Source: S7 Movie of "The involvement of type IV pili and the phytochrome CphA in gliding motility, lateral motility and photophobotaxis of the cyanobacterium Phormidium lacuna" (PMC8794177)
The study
The authors insert a kanamycin resistance cassette into genes of the type IV pilus apparatus and into a phytochrome gene of Phormidium lacuna (strain HE10DO), then compare mutants and wild type on agar, in liquid medium and in response to light from below.

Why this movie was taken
It is one of a series, one movie per strain, filmed in liquid culture. This strain carries the cassette in pilM, which encodes a proposed inner-membrane component of the type IV pilus. Filaments were grown without kanamycin for 5 days, cut and separated with an Ultraturrax rotating knife, and placed in f/2 seawater medium in a 5 cm Petri dish without agar. Single view through a light microscope, 10x objective, colour camera; no fluorescent marker, the green is the filaments as seen in the microscope image. Recordings were 30 s, not time lapse; the exact length of this clip is not stated. No clock or scale bar.

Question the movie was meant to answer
Do filaments of this mutant change position or shape in liquid, and if so, which ones, how, and in what direction?

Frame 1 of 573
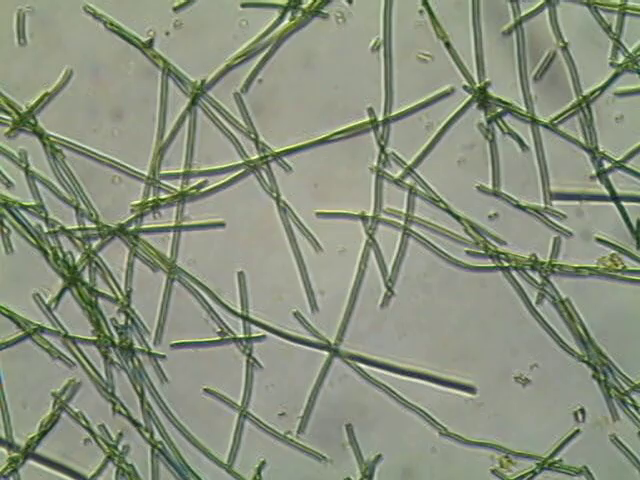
Each green thread is a filament of *Phormidium lacuna*, a chain of cells joined end to end and coloured by its photosynthetic pigments. In related filamentous cyanobacteria, filaments glide along their long axis, and type IV pili are one proposed motor: ATPases extend and retract pilin fibres that grip a surface or neighbour, while secreted polysaccharide may help adhesion or sliding. PilM, known elsewhere as an actin-like protein on the cytoplasmic side of the inner membrane, helps hold the pilus machine together through PilN. The cassette in pilM should therefore test whether filaments need an intact pilus machine to move. Cyanobacteria often carry many chromosome copies, so some intact pilM could persist after growth without kanamycin.

The culture now is a loose mesh of evenly green filaments, with no obvious widespread bleaching. Short, blunt-ended pieces probably reflect the rotating knife. Many filaments are straight or gently curved, so they seem fairly stiff; others cross or lie together in bundles, where neighbours could offer traction. A few lie out of focus, at another depth in the liquid. One frame cannot reveal movement: active gliding should shift individual filaments lengthwise or bend them independently, whereas flow would carry neighbours together.

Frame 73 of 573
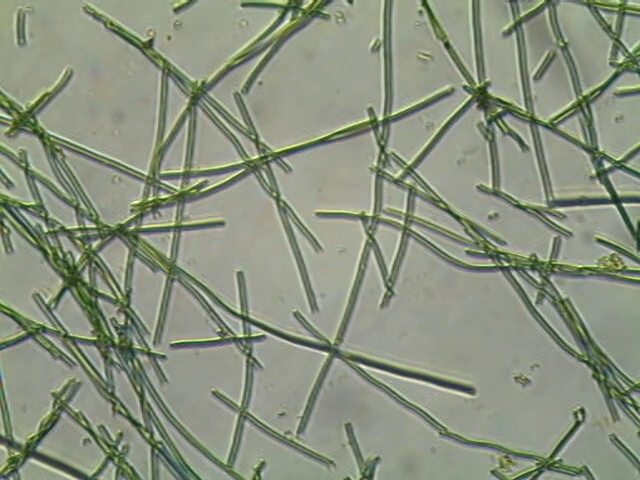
A few filaments of the pilM strain are moving, while most of the mesh stays put. In the lower part of the field, left of centre, a short filament slides steadily along its own axis across a neighbour, both ends advancing together toward the lower right without bending. Near the lower right corner, another filament pushes its tip up to a small particle while tilting slightly.

The liquid itself is not still. Unattached specks near focus creep toward the bottom edge, and some blurred ones at another depth drift the opposite way; the loose debris that holds its place is probably stuck to the dish. The short filament travels at an angle to this drift and somewhat faster than the specks, so active gliding still fits best, but passive transport has to be weighed for any loosely held filament. At the right edge, an out-of-focus filament slowly pivots; being at another depth, it could be driven actively or by this drift.

The cassette in pilM has therefore probably not abolished gliding in every filament. Residual intact pilM copies, a pilus machine that partly works without PilM, or a separate slime-based mechanism could each explain this. The still majority may be idle, tethered in bundles, or impaired; without wild type alongside, this clip cannot tell.

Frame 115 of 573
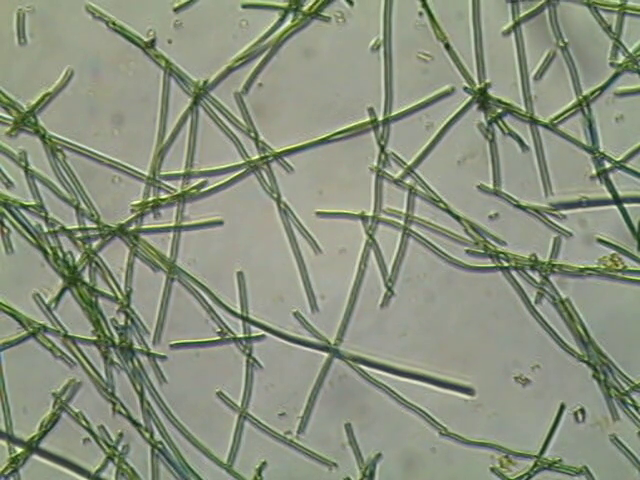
The pilM strain still has the same few movers. Near the lower right corner, the filament that had pushed its tip up to a particle now swings that tip sideways and stands more upright, leaving the particle where it was. The tip holds contact at first, then separates over the second half of the interval, so any adhesion was weak or brief. Its lower part stays among crossing filaments, where cell-surface contacts probably supply both pivot and traction. A slightly bent filament turning about its long axis could sweep its tip like this; *Phormidium* sp. KS does turn about its axis as it glides (PMC4284469). Release of elastic strain is an alternative.

The short filament left of centre keeps sliding slowly toward the lower right, with no reversal. Near the upper right, the long, nearly upright filament is also moving: its free lower end draws upward, against the drift of loose specks near it. The out-of-focus filament at the right edge keeps tilting slightly, and another in the lower left corner shifts; drift remains possible for both. Most of the mesh holds its place, including the long dark filament in the open centre, but the knot of crossing filaments at the upper left slides sideways together by about a quarter of a filament width, showing that a pull on one filament is passed to those it crosses.

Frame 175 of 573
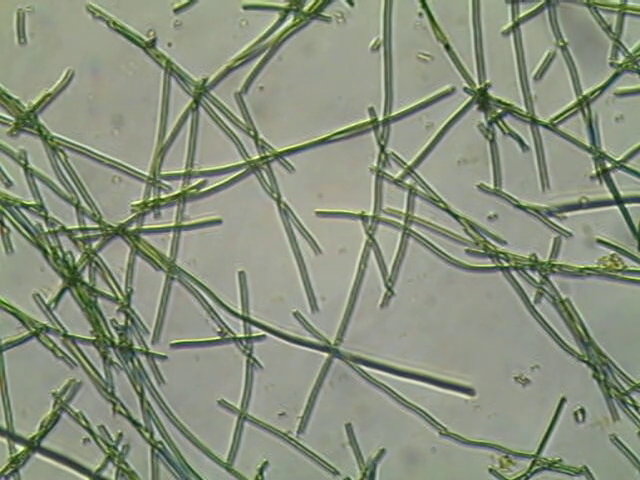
In the pilM strain, a short filament at the bottom edge now pushes its tip obliquely upward beside a still neighbour, a slow lengthwise advance against the downward drift of the liquid. Near the upper right, the long, nearly upright filament goes on drawing its free lower end upward and slightly aside, without obvious shortening or buckling. A lengthwise pull by its cells, probably gripping the filaments it crosses, fits best, although its other end is out of view. The filament near the lower right corner has changed from swinging to mostly lengthwise advance, its tip extending farther from the crossing that holds its base.

The short filament left of centre still keeps its general direction, but now also shifts sideways, toward the bottom edge. Loose specks beside it drift that same way, so the liquid may be adding to its own gliding; deflection by the filament it crosses is an alternative. The out-of-focus filament at the right edge keeps lowering its free end. The particle beside it stays put but appears stuck, whereas free specks not far away move in the same direction as the filament, so passive sinking or drift cannot be excluded. Some filaments in the left-hand mesh shift together by a fraction of a filament width. Most others remain still, so motion in this strain is slow.

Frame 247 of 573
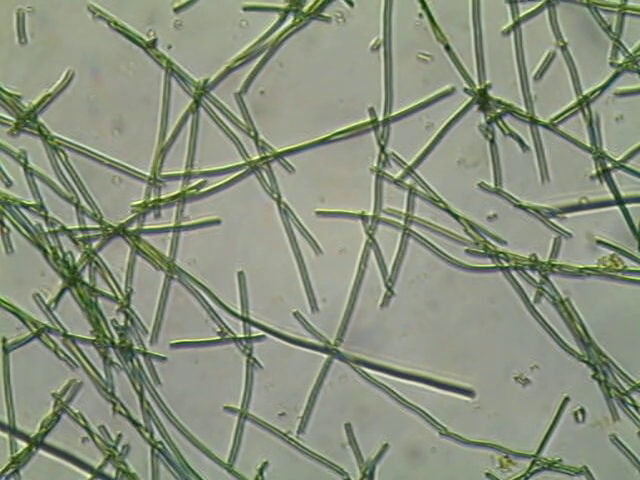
The gliding filaments of the pilM strain keep moving slowly in unchanged directions, with no visible reversal. The short filament left of centre slides on toward the lower right, now mostly along its axis, while the filament it crosses stays put. The loose specks beside it still drift toward the bottom edge, so drift may have added the earlier sideways shift, but it does not account for the oblique, lengthwise travel, which favours propulsion by its own cells. The long filament at the upper right is still drawing its free lower end upward by a similar small step, so its pull is sustained rather than a single release of strain.

At the bottom edge, the short filament pushes its tip further obliquely upward. At the upper left edge, a new filament tip comes into view. At the left edge, an upright filament shifts sideways, most clearly at its upper end, as if pivoting; it may be dragged by a contact outside the view. The filament near the lower right corner has stopped advancing and leans back a little toward the particle it had left.

Most of the mesh remains at rest, so some motive force probably persists in this strain, but its source cannot be identified here.

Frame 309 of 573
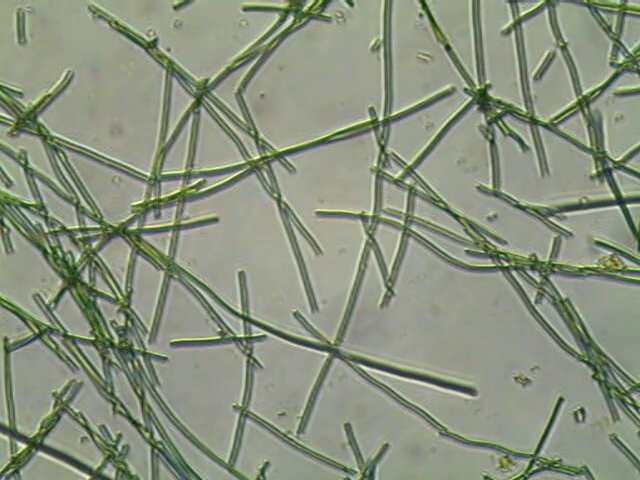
The same few filaments of the pilM strain are still moving, each in its own direction. The short filament left of centre glides on toward the lower right, both ends advancing together across a stationary neighbour. The long filament at the upper right draws its free lower end further upward, and a filament at the upper left draws its free end back along its axis toward a tangle. All keep an almost constant pace, so their cells probably share a stable polarity and keep delivering force; elastic recoil should have slowed and faded.

Near the lower right corner, the filament's free tip swings sideways toward the centre and the filament stands more upright, with little lengthwise advance. Its base among crossing filaments probably acts as a pivot, with force applied there rather than at the tip. At the left edge, the upright filament's upper end continues a small sideways shift.

The short filament that was pushing from the bottom edge now barely moves, so activity may pause. The long dark filament's tip creeps outward at most slightly, and most of the mesh stays put. Loose specks near focus still drift toward the bottom edge; because the two upper filaments withdraw against or across that drift, the liquid is unlikely to be carrying them.

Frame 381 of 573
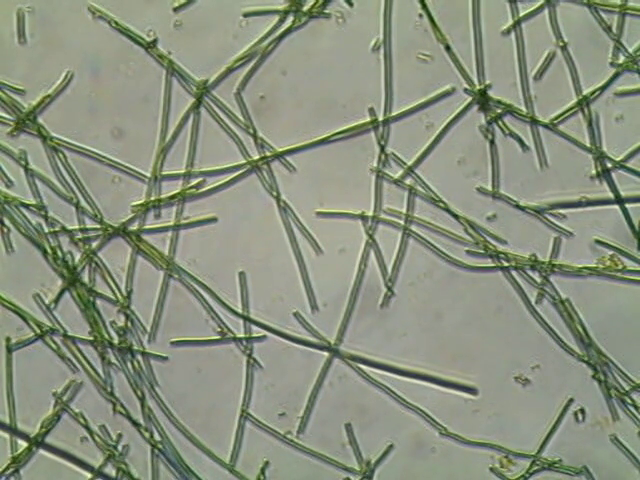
The pilM strain's moving filaments can reverse a swing as well as sustain it. Near the lower right corner, the filament's free tip holds still at first, then swings back away from the centre toward the particles it had left, undoing much of its earlier turn. Simple elastic recoil would not predict this; renewed or redirected force at its crossed base, perhaps pili or slime acting on neighbours, fits better, though being pushed by a neighbour is possible.

The short filament left of centre keeps gliding toward the lower right, and its trailing end has now drawn up to the neighbour it crosses. Its leading end has reached the small cluster at the bottom edge, where one short filament shifts slightly. The long filament at the upper right still draws its lower end upward.

The long dark filament's tip does not advance, and most of the mesh stays still. Activity therefore remains confined to a minority, with steady gliding and changeable swinging side by side.

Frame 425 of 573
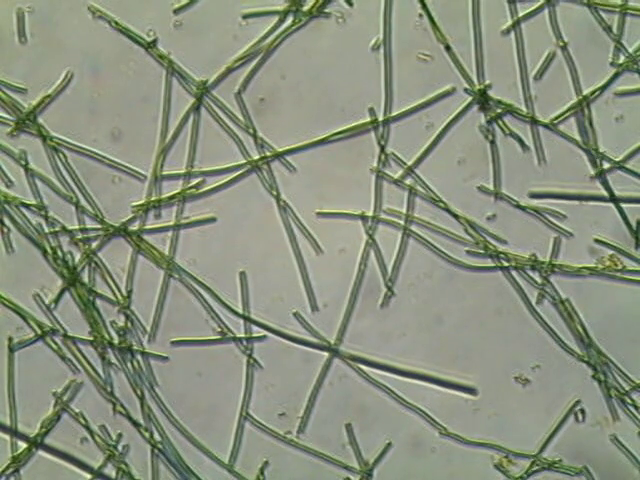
The out-of-focus filament at the right edge now reverses its earlier swing: its free end rises instead of sinking and extends further into the open field. Loose specks near focus keep drifting steadily toward the bottom edge, so that drift does not explain the rise, but blurred specks at other depths move the opposite way and this filament lies out of focus, so passive transport is not ruled out. Lengthwise advance combined with a swing is also what a gliding filament pivoting on contacts outside the view would produce, and a change of tilt in depth could add to the apparent extension.

Near the lower right corner, the free tip swings on in its new direction until it lies beside the particle again, while the crossed base shifts slightly, supporting force applied there.

The short filament left of centre has slowed to a slight advance and now bows along its length. Its trailing end lies at the neighbour it crosses, and that neighbour shifts briefly aside and returns, so the two are probably in contact and the crossing, rather than only the bottom-edge cluster, may be holding it back. The long upper-right filament still draws its lower end upward. Most of the mesh remains still, so motility in this pilM strain stays individual, and swings can change direction.

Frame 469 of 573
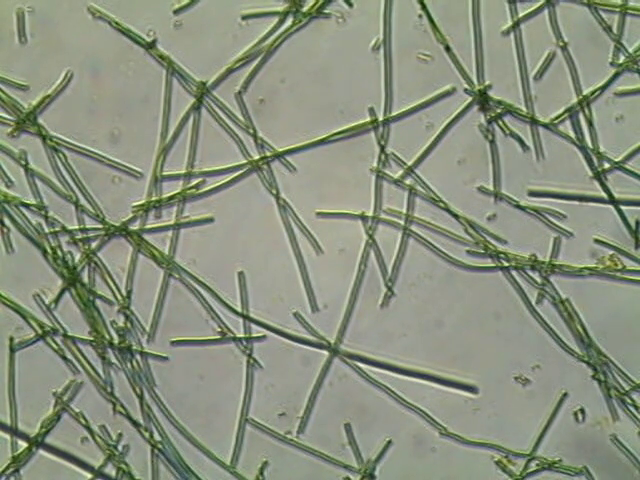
The pivoting filament near the lower right corner reverses its swing again: its free tip leaves the particle and moves steadily back toward the centre while pushing a little farther out. Loose specks elsewhere in the field hold one slow, steady direction, so drift alone would hardly reverse it, though a tug from filaments out of view could. Repeated back-and-forth sweeps fit poorly with a single release of strain. They need not mean that its motor reverses each time: a slightly bent filament turning about its long axis would trace a cone, seen from above as a side-to-side swing. In *Phormidium* sp. KS, gliding filaments turn about their axis and the tip can precess in this way (PMC4284469). Changing grip at its crossed base is the alternative, and this view cannot separate them.

The short filament left of centre creeps on toward the lower right. Its trailing end has drawn through to the near edge of the neighbour it crossed, still touching it, and the bow in its length has mostly straightened, so the contact slowed it but did not stop it. The long upper-right filament still draws its lower end upward. The out-of-focus filament at the right edge has nearly stopped, and most of the pilM mesh remains still.

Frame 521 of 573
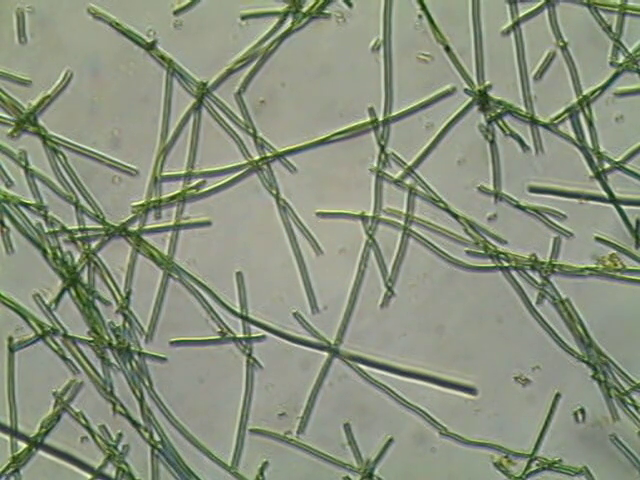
The short filament left of centre in the pilM strain breaks sideways at the neighbour it had been crossing. Just after the interval begins, its trailing end jumps toward the bottom edge along that neighbour within a few frames, and its gentle curve flips to the opposite side; it then resumes a slow advance. A jump this fast looks like the release of a bent filament from a weak contact, or a bent filament rolling over on its axis, rather than a change of motor. Its front is not lodged: in line with it, a filament tip emerges on the far side of the bottom-edge cluster, most likely its own leading end passing through, so forward thrust continues.

At the upper left, a filament goes on drawing its free end slowly back along its axis toward a tangle, as it has for some time, another likely slow glider pulling on crossed neighbours. A horizontal filament at left also draws its free tip back, slightly faster than before. The long upper-right filament still draws up its lower end.

Near the lower right corner, the pivoting filament swings toward the centre, then nearly stops midway, so its sweep is intermittent rather than a steady rotation. Small sideways shifts occur in a few other filaments, but most stay put, so the motion remains individual.

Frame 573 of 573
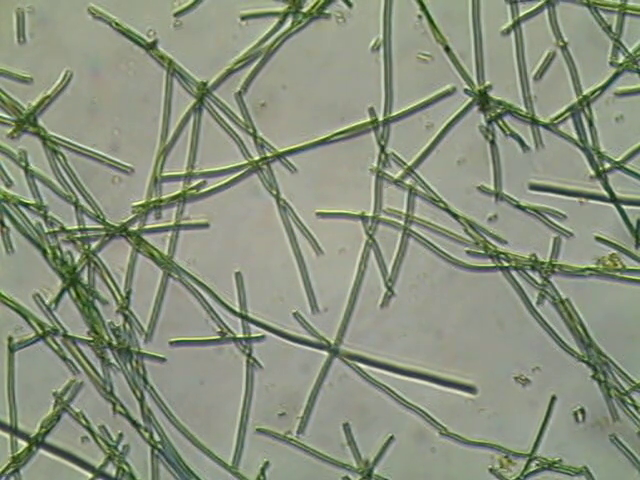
The pilM strain ends the clip still moving in the same slow, individual way. The short filament left of centre continues its lengthwise advance: its trailing end shifts toward the lower right again and rises slightly instead of swinging on, while the tip beyond the bottom-edge cluster reaches further out. Crossing a neighbour and a cluster has therefore deflected it without turning it round, as expected if its cells keep pushing in the original direction.

Near the lower right corner, the pivoting filament first draws its tip back slightly, then swings it a little further toward the centre. A piece at its crossed base also shifts, so force there remains plausible, though a change of tilt could mimic the shortening.

The upper-left filament keeps withdrawing toward its tangle, and the long upper-right one keeps drawing up its lower end, both at the pace they have held for most of the clip. Loose specks still drift slowly past, but in a different direction from these two. Most filaments stay put. Motility is therefore probably present in a minority of this strain, without a shared direction; whether residual PilM, a partly working pilus machine or slime drives it remains unresolved, as does any loss relative to wild type.

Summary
*Phormidium lacuna* filaments are stiff chains of cells. In related cyanobacteria, type IV pili probably work with secreted slime to drive gliding, and PilM helps assemble the pilus machine. In this pilM-insertion strain, most filaments stayed nearly still while a minority moved slowly and separately. With no clock, I give frame numbers.

The short filament left of centre slid toward the lower right from frame 1 to 573, by nearly half its length; it bowed and slowed at a crossing, sprang off it just after frame 469, and probably pushed its front through the bottom-edge cluster. The long upper-right filament drew its lower end upward throughout, and the upper-left filament withdrew from at least frame 115. A horizontal filament at left slowly drew back its free tip, and another tip emerged at the upper left edge by frame 247. The bottom-edge filament advanced from about frame 90 to 240, paused until about 310, then resumed. The lower-right filament advanced its tip by frame 175, then swung back and forth. The out-of-focus right-edge filament dipped, then rose and extended by frame 425. The upper-left and left-hand mesh shifted as a unit by about half a filament width or less.

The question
Yes: a minority of filaments in this mutant change position in liquid. Lengthwise shifts are clearest in the short filament left of centre and the upper-left and upper-right filaments (compare frames 1, 175, 309, 469 and 573). Pivoting is clearest near the lower right corner. The liquid is not still: free specks near focus drift toward the bottom edge and blurred ones the opposite way, at speeds close to those of the filaments, while stuck debris stays put. The upper filaments withdraw against or across the near-focus drift, so active gliding is likely for them; for the right-edge filament and small sideways shifts, passive movement remains possible. Shape changes are minor: slight, transient bending, with no clear coiling or waving.

The movie answers this clearly for movement and direction, and only partly for shape, because tilt in depth can mimic it. In the companion wild-type movie in liquid, with a similar number of frames, many filaments sweep sideways and about a quarter of the filament area leaves its starting place, against about 6% here. Lateral movement therefore looks much weaker in this mutant, but this compares one field each, with different crowding. Whether intact pilM copies remain, and which motor acts, cannot be seen; *P. lacuna* carries about 20–90 chromosomes per cell (PMC7292380), so incomplete replacement is possible.

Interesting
1. *Similar pace.* From frame 175 to 573, the short glider and the two longer upper filaments travelled roughly equal distances at nearly constant speed. Force may be spread along the cells, so speed does not depend on length. Confidence is low to moderate, with three filaments and a drift of similar size. Test: track many filaments of known length in wild type and mutant, with tracer beads to subtract flow.

2. *Contact and movement.* Clear gliders cross or touch neighbours, while the isolated short piece in the upper left corner stays put. Traction may need a partner or surface, but the piece may be damaged or stuck. Confidence is low. Test: compare isolated and touching filaments at different dilutions, with pilus labelling.

3. *Steady gliding, reversing swings.* Lengthwise movers showed no clear reversal, while the lower-right tip swung both ways. *Phormidium* sp. KS on agar reverses only every 5–10 minutes and turns about its axis as it glides (PMC4284469), so a clip this short need not catch a reversal, and swings could come from rotation of a bent filament; changing grip is the alternative. Confidence is moderate for the pattern, low for the cause. Test: attach beads to reveal rotation, image in three dimensions, and record longer. Genotyping pilM copies in moving and still filaments would separate residual PilM from PilM-independent motility.

